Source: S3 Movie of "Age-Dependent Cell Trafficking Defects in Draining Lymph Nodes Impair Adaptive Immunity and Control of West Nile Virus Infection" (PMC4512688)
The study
The authors infect adult (4-month-old) and old (18-month-old) C57BL/6 mice with West Nile virus and examine antibody responses, the draining lymph node, and lymphocyte behaviour, including by transferring labelled cells between mice.

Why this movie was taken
To follow donor T cells inside a lymph node. Naïve CD4+ T cells were sorted from uninfected adult and old mice, labelled with different dyes (CellTrace CFSE or Violet; adult = green, old = blue) and injected together into adult mice infected under the skin 48 hours earlier with the milder Kunjin strain (WNV-KUN). About 6 hours later the draining lymph node was removed, kept in warm oxygenated medium and imaged by two-photon microscopy. Colours show donor age only; the paper does not explain the cyan objects. Single panel, 3D view with axes in µm. The printed clock (read as min:s) runs from 0:00 to 30:29 over 73 frames, about 25 s apart. Scale bar 50 µm.

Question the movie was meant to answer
How do naïve CD4+ T cells from adult and old donors move within the lymph node, and does their movement depend on donor age?

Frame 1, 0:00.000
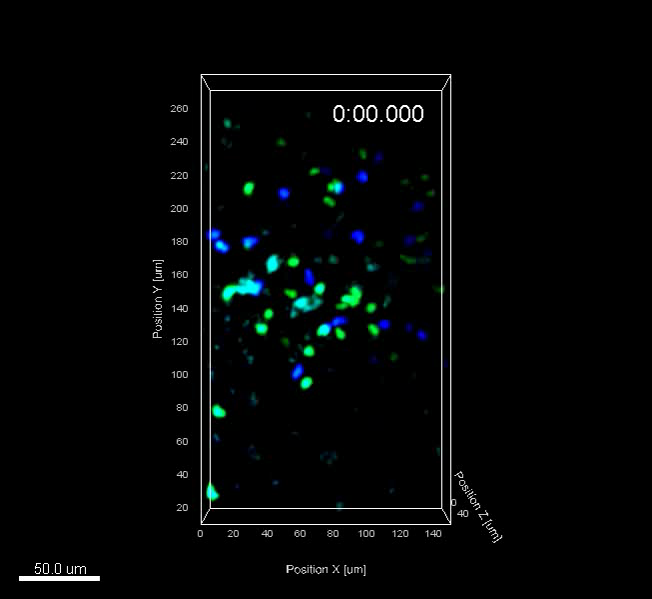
The movie looks into a living lymph node, where naïve CD4+ T cells search for antigen. From other work, such cells leave the blood through high endothelial venules using CD62L, CCR7 and LFA-1. They then crawl through the T-cell zone along a fibroblastic reticular network rich in CCL19 and CCL21, typically at about 10 µm/min, briefly touching dendritic cells. Two days after Kunjin infection, this node is probably receiving viral antigen and inflammatory signals, although few polyclonal naïve cells would recognise that antigen. Because adult and old donor cells share one adult host, the comparison tests differences carried by the T cells themselves, not the effect of an aged node.

Both populations have reached the tissue within about 6 hours and lie intermingled, mostly in the middle and upper part of the volume, so old cells can still home here. Most are compact bodies several micrometres across, as expected for small lymphocytes; some are elongated, which suggests crawling, but one frame cannot show speed. The sparse lower region is probably packed with unlabelled host cells. Larger, irregular objects carrying both signals may be autofluorescent or dye-laden phagocytes, or adult and old cells overlapping in depth; their identity remains open.

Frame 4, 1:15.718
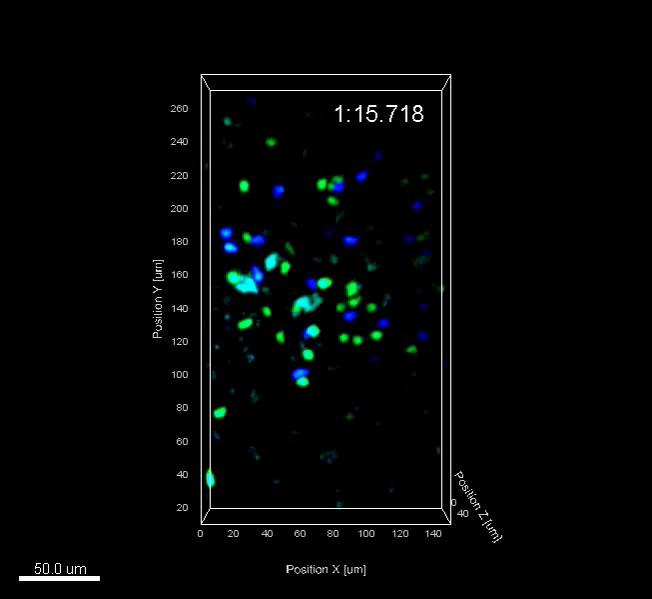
Naïve CD4+ T cells of both ages are now clearly crawling, each on its own heading, as expected of a search without a shared attractant gradient. The stationary faint specks rule out tissue drift. One adult cell left of centre travels about 10 µm in 75 s, roughly 8 µm/min, elongating as it goes; several old cells cover 5–8 µm. Near neighbours of both ages hardly move, perhaps pausing, touching unlabelled cells, or moving in depth, which this view hides. Old cells therefore retain motility, probably driven by Rac/Dock2-dependent actin flow downstream of CCR7, but so few steps cannot rank the ages. An adult cell appearing beside an old one near the left edge has probably come from another depth.

The large dual-signal cluster partly resolves: an adult and an old cell separate from a central mass that stays put. That cluster was thus partly overlapping T cells, while the persistent irregular bodies fit sessile phagocytes or stroma better, though stalled cells remain possible. At the lower-left edge, however, a bright cell carrying both signals shifts about 9 µm, so a dual signal alone does not mark a sessile body.

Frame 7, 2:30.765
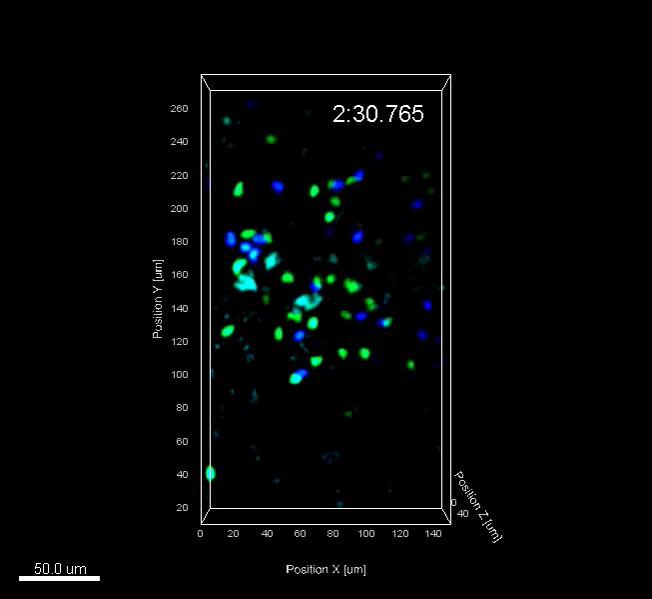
Naïve CD4+ T cells of both ages keep searching at similar peak speeds, with fast crawlers passing through a crowd of paused cells. An adult cell right of the upper compact dual-signal body covers about 14 µm in 75 s (roughly 11 µm/min). An old cell leaving the large left-hand body lengthens along its path and covers about 13 µm, so at least some old cells can polarise and sustain actin-driven crawling at adult-like speed. Several old cells toward the right edge barely shift, but so do some adult cells, so these examples do not settle the population averages.

Two old cells and that adult cell now gather near other donor cells at upper left. They may share stromal tracks or a dendritic cell, neither labelled, or have met by chance. An adult and an old cell lower in the cluster remain paired, while another mixed pair separates.

One lower-left adult cell fades out as another appears higher up, probably through movement in depth. The irregular bodies stay put as T cells bend around or leave them, strengthening the sessile-cell reading.

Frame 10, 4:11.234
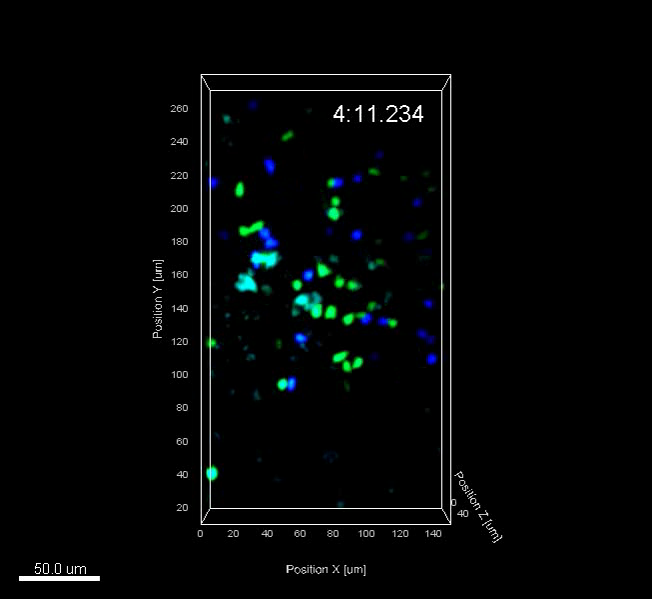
Naïve CD4+ T cells of both ages keep alternating runs with pauses. An old cell near the top, nearly still at first, then accelerates and covers about 13 µm over the 100 s (roughly 8 µm/min), matching an adult cell that travels about 12 µm to the left edge. Another adult crawls about 14 µm past an almost stationary old cell, so contact between donor cells does not necessarily stop them.

The lowest mixed pair shifts about 8 µm together, probably sharing a stromal track. Nearby, one adult catches up with two slower ones, forming a trio; an unlabelled dendritic cell could hold them, but so could chance. An adult leaves the large left-hand body and probably now abuts the compact one above, while both bodies stay put, as sessile cells would.

Most old cells toward the right edge remain nearly still, but so do several adults higher up. Pausing could therefore be more frequent in old cells, yet local tissue or movement in depth could explain it equally well.

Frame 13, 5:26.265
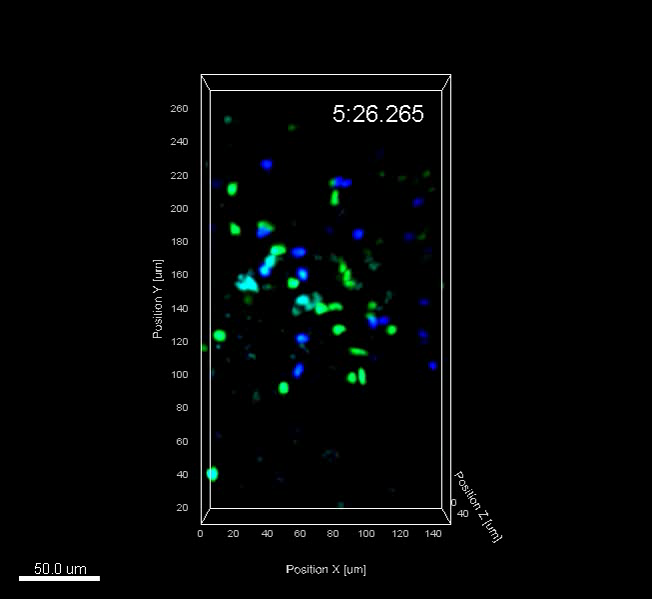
Naïve CD4+ T cells of both ages keep switching between contact and running, and this interval's longest clear run belongs to an old cell. It slides off the flank of the upper compact body and travels steadily about 18 µm in 75 s (roughly 14 µm/min), so ageing has not capped peak speed in every cell.

The lowest mixed pair splits when its old member stretches and crawls about 9 µm away while the adult stays almost still, so here the adult pauses. The adult trio also disperses: one elongates and leaves sideways while two move off together, making stable capture by a dendritic cell less likely than brief encounters.

The upper compact body changes shape as an adult and an old cell emerge at opposite ends, so my earlier reading of it as wholly sessile was too strong; the large lower one still holds its place. Most old cells near the right edge remain slow, leaving the population average open.

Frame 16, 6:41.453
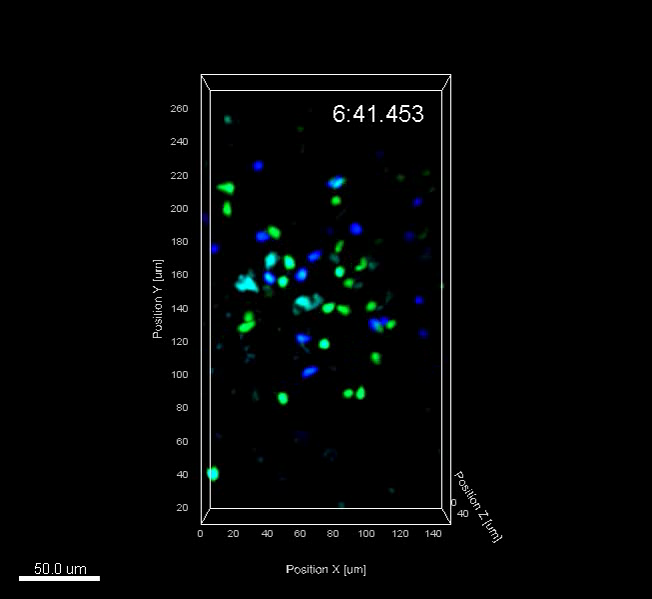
Naïve CD4+ T cells keep switching between pausing and running, and this interval catches the switch itself. An adult at the lower left rests, then stretches and crawls about 16 µm, nearly all of it in the last 50 s (close to 20 µm/min), until it abuts another adult. An old cell low in the cluster similarly sits still before elongating and moving about 6 µm in the final 25 s. Both probably reflect the onset of front-directed actin flow, so a slow cell is not necessarily an immotile one. Two adults move about 10 µm side by side, perhaps along shared stroma.

An adult and an old cell leave opposite ends of the upper compact body while its core stays put; its earlier shape change was therefore probably departing T cells, and the core could still be sessile. At the top, an adult sliding across an old cell creates a new dual signal, showing that overlap can mimic one.

Long runs are mostly adult here, but old cells still cover up to about 10 µm, and the sample remains small.

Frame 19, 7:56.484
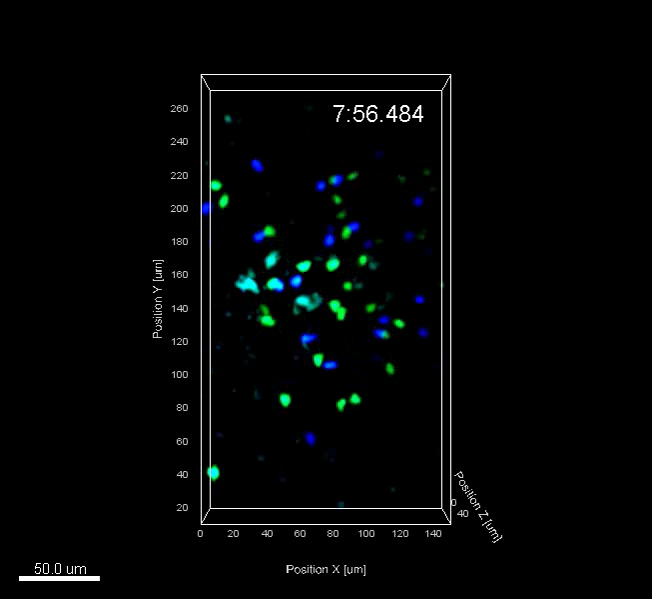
Naïve CD4+ T cells of both ages keep searching by crawling past one another, and most brief meetings do not stop them. Low in the cluster, an old cell travels about 13 µm in 75 s (roughly 10 µm/min) while an adult elongates, passes close to it and covers about 10 µm. Higher up, another old cell stretches and moves about 13 µm, so these runners again perform alike.

Left of centre, an old cell and an adult swap sides, briefly merging into one dual signal, as overlap in depth would. At the top, an old cell and an adult leave the dual-signal group in opposite directions, but an adult and an old cell that have adjoined there since the first frame stay together. A shared unlabelled partner could hold them, or two stalled cells may simply overlap in depth. The cores of the irregular bodies stay put, as sessile cells would. An old cell brightening in the sparse lower region probably rose from another depth.

Dim old cells near the right edge remain stalled, but so do dim adults above them and an adult beneath the top pair. Local tissue or poor cell health could explain this as well as age.

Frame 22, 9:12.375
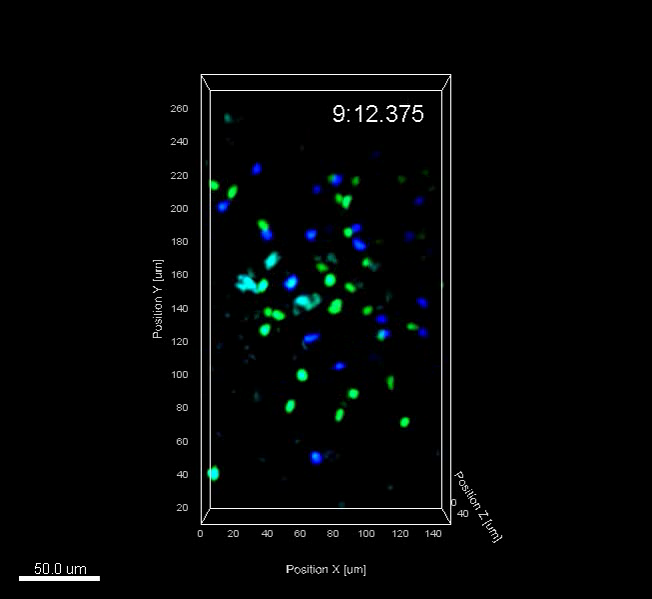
Naïve CD4+ T cells of both ages keep crawling in different directions, and their clear runs again overlap in speed. The old cell in the sparse lower region moves about 14 µm in 75 s (roughly 11 µm/min), and another in the upper middle covers a similar distance; one adult low in the cluster travels about 13 µm.

Contacts vary in duration. At upper left, an old cell and an adult pivot around each other without separating, perhaps held by an unlabelled cell or sharing a stromal junction. Elsewhere, an old cell leaves an adult and overlaps another old cell, while that adult crawls to the large left-hand body. Another adult moves off to expose a faint dual-signal body that stays behind, as a sessile cell would.

One old cell below the centre stays stretched yet barely advances, so elongation alone does not prove crawling. An adult appearing at lower right probably came from another depth. Slow cells of both ages persist, leaving average speeds unresolved.

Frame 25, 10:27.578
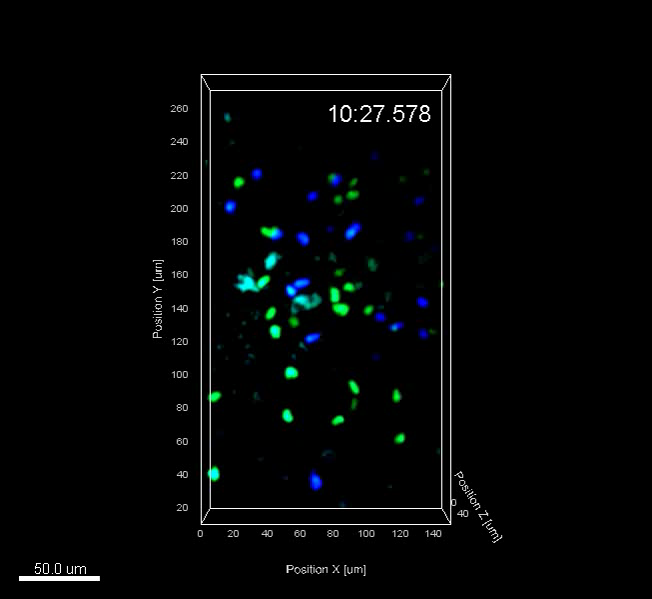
Naïve CD4+ T cells of both ages keep crawling, and the most persistent run belongs to an old donor cell. Alone in the sparse lower region, it extends its earlier run by about 14 µm in 75 s (roughly 11 µm/min), so at least this old cell can sustain directed crawling for minutes.

Contact again has mixed outcomes. An adult near the right edge travels about 13 µm, passing over a stationary old cell without stopping. The two overlapping old cells left of centre separate, and an adult leaves its adult neighbour by about 10 µm. The upper-left mixed pair still pivots without parting; such a lasting association favours a shared unlabelled partner or stromal junction over chance, but does not show antigen recognition.

Higher up, an old cell moves about 10 µm across an adult whose signal then disappears, probably through overlap or movement in depth. The irregular bodies, several old cells near the right edge and an adult near the top stay put, so neither age is uniformly motile.

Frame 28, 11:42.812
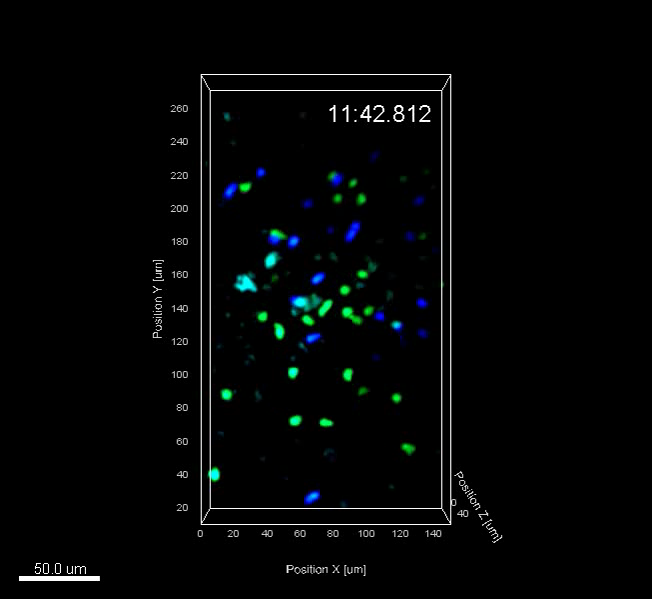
Naïve CD4+ T cells of both ages keep crawling at overlapping speeds. The longest clear run is an adult's, about 14 µm in 75 s (roughly 11 µm/min) above the centre; an old cell leaving its old neighbour covers about 11 µm. The lone old cell in the sparse lower region adds about 10 µm and bends its path, consistent with persistent crawling that turns.

The other old neighbour moves onto the central irregular body, which brightens there into a compact dual signal, probably overlap. Two adults also approach that body's lower flank. A phagocyte or stromal crossroads could bring them together, but so could chance. The large left-hand body stays put while its adult partner moves off and fades, probably in depth.

The upper-left mixed pair remains associated, its adult swinging across the old cell, as a third donor cell, an old one, approaches. One broad adult signal separates into two cells, more likely overlapping neighbours than division. Right-edge old cells and an adult near the top remain stalled.

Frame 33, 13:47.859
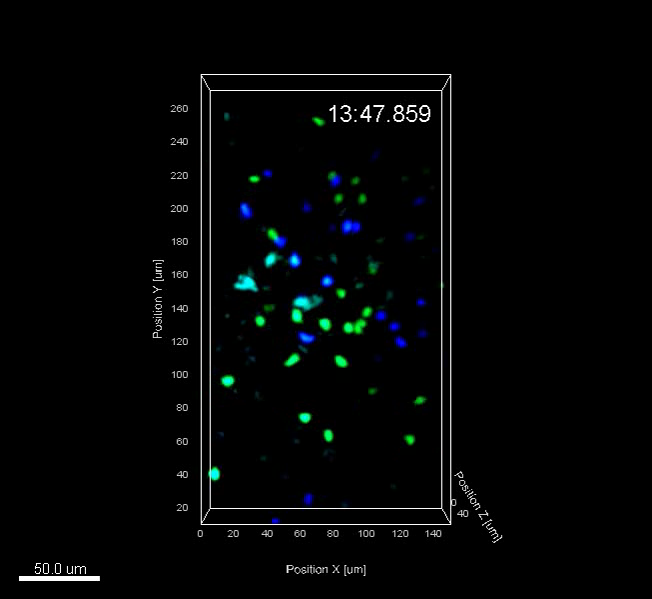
Naïve CD4+ T cells of both ages keep alternating runs with pauses, and the cell that ran longest alone now stops. The old cell in the sparse lower region shifts only about 3 µm net in 125 s. It stays bright for the first 75 s, then dims, so it has probably paused and then begun to leave in depth; sustained running is a phase.

The upper-left mixed pair finally parts. Its old member stretches, then crawls about 15 µm away (roughly 7 µm/min), while the adult edges toward the other old cell. My preference for a shared partner or junction is therefore weaker. A second mixed pair, left of centre, swaps sides but remains together.

Near the right edge, an adult leaves a dual signal, exposing an old cell that stays nearly still, and crawls roughly 20 µm (about 10 µm/min) to other adults; that signal was overlap. Two adults below the central body meet, merge briefly and separate, one stopping at its flank. The irregular bodies and the bright lower-left dual-signal cell stay put, and average speeds remain unresolved.

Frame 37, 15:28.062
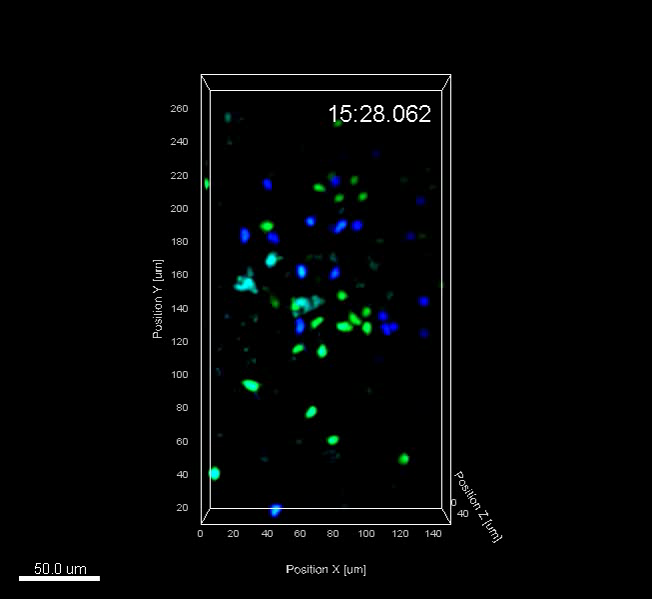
Naïve CD4+ T cells of both ages keep crawling, and one of the slow old cells near the right edge now shows that it can move. The lowest of a row of three stretches and travels about 12 µm in 100 s, nearly half of it in the last 25 s, until it abuts its neighbours, which stay put. At least this cell was paused rather than unhealthy or immotile.

Elsewhere, the old cell that left the upper-left pair continues about 15 µm (roughly 9 µm/min), matching an adult at lower left that covers about 14 µm. Among the crowded adults, one appears to cross others and emerge about 20 µm away within 75 s, though overlap makes its identity uncertain.

An adult settles against the central body as an old cell approaches from below; phagocyte contact or chance would fit. The left mixed pair begins to part.

The lone lower old cell fades away after its pause, probably in depth. A different old cell brightens at the lower edge and crawls about 9 µm inward.

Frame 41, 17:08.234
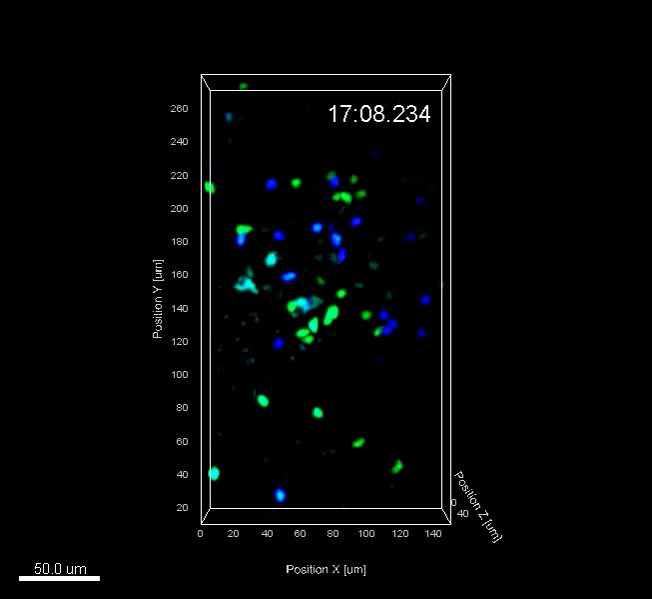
Naïve CD4+ T cells of both ages keep crawling at overlapping speeds, with several paths now converging. An old cell beneath the central irregular body edges upward, then slips across it, apparently covering nearly half of its roughly 13 µm path in the last 25 s. The body stays put, so contact with a sessile phagocyte or stromal junction is possible, but so is crossing at another depth. Three adults gather just below; one then climbs past the others toward the body, so the gathering does not hold every cell.

At upper left, an adult crawls about 14 µm (roughly 8 µm/min) to abut an old cell; higher up, another covers a similar distance, passing an old cell to reach an adult. Two old cells approach from opposite directions.

An old cell near the lower edge moves about 9 µm but slows progressively, entering a pause or moving in depth. The right-hand old trio stays together as an adult arrives, while two adults near the top barely shift, so neither age is uniformly slower.

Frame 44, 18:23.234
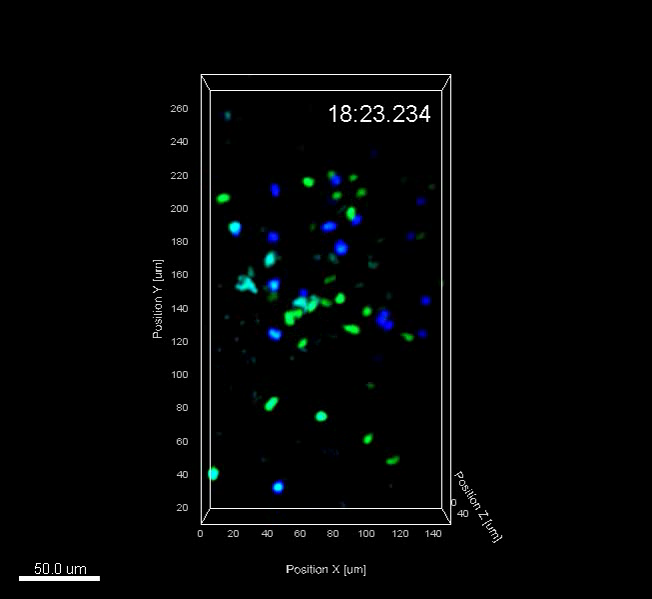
Naïve CD4+ T cells of both ages still crawl and pause, with most of the action around the central irregular body. The old cell crossing it emerges on its upper flank within 25 s, then barely moves, while one adult climbs about 12 µm (roughly 10 µm/min) onto its right flank. Two other adults converge from opposite sides and touch at its lower left. A sessile phagocyte or stromal junction could attract or briefly detain cells of both ages, but crowding or depth overlap would also fit.

The large adult signal nearby splits into two cells that leave in different directions, so it was overlap. Two approaching old cells merge into one signal, and the upper-left mixed pair becomes a compact dual one, again probably overlap.

An old cell runs about 11 µm, then stalls in the last 25 s. The adult beside the right-hand old trio vanishes as a faint one appears about 18 µm away, too far for ordinary crawling in 25 s; different cells changing depth are likelier.

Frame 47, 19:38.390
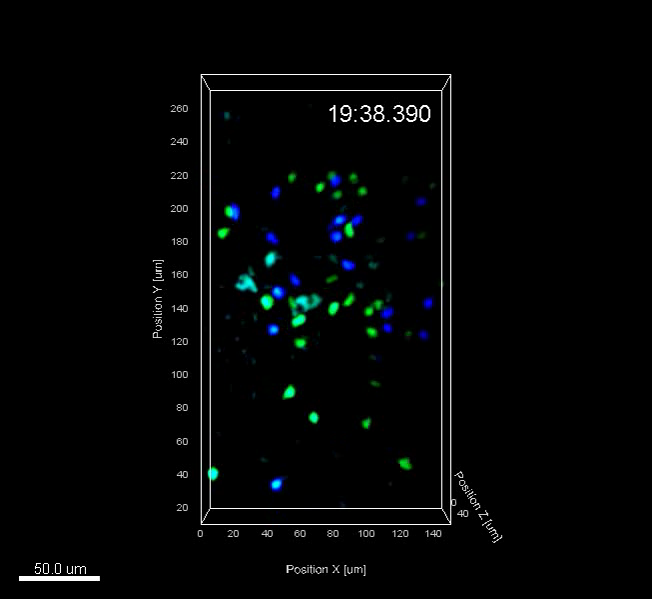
Naïve CD4+ T cells of both ages keep making brief contacts and then leaving, and two tight groups come apart. The merged old pair resolves within 25 s into two cells that move away in opposite directions, one about 11 µm over the interval (roughly 9 µm/min). The upper-left dual signal splits into an adult and an old cell, confirming overlap. That old cell crawls about 10 µm and meets a second adult, so its partner has changed. The right-hand old trio shows only two signals, the upper one broad, so one cell probably lies over another rather than having left.

At the central body, the old cell leaves its upper flank by about 9 µm, while one adult slides up the left flank and another moves beneath. The core stays put, so a sessile cell or stromal junction could delay T cells, but it does not hold this one.

A lower adult covers about 13 µm (roughly 10 µm/min). The lowest old cell and several adults at the top remain stalled, leaving average speeds unresolved.

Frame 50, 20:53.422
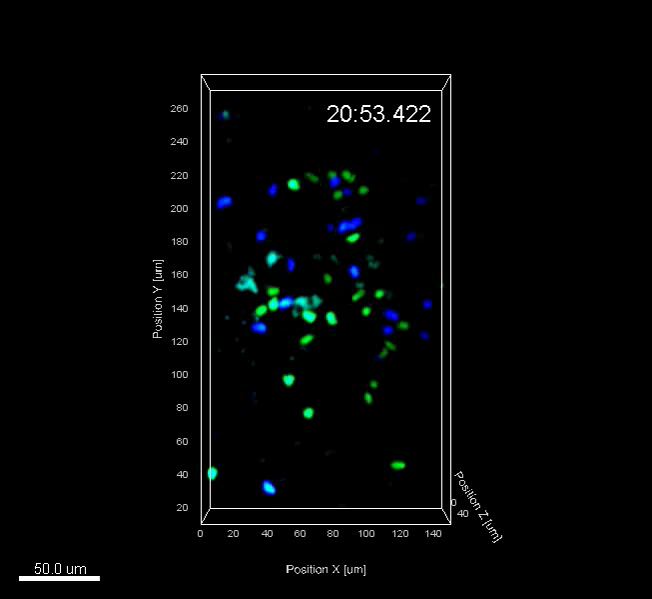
Naïve CD4+ T cells of both ages keep searching, but the fastest clear runs here are adult. At lower right, an adult that lingers for 25 s stretches and covers about 16 µm, nearly all of it in the last 50 s (roughly 17 µm/min). This again fits an onset of front-directed actin flow. Three old cells manage about 8–10 µm, and the lowest one, stalled before, lengthens and shifts about 5 µm, so it had paused rather than lost motility.

Donor cells exchange places at the central irregular body. An adult leaves its left flank and crosses an old cell heading the other way, travelling about 13 µm, while that old cell comes to abut the stationary core. Shared stroma or overlap in depth could explain the crossing. The large adult signal nearby resolves into two adults, so it was probably overlap.

At upper left the mixed pair parts; its old member moves off about 8 µm, while both adults there thin and vanish, probably leaving in depth. The bright lower-left dual-signal cell remains stalled.

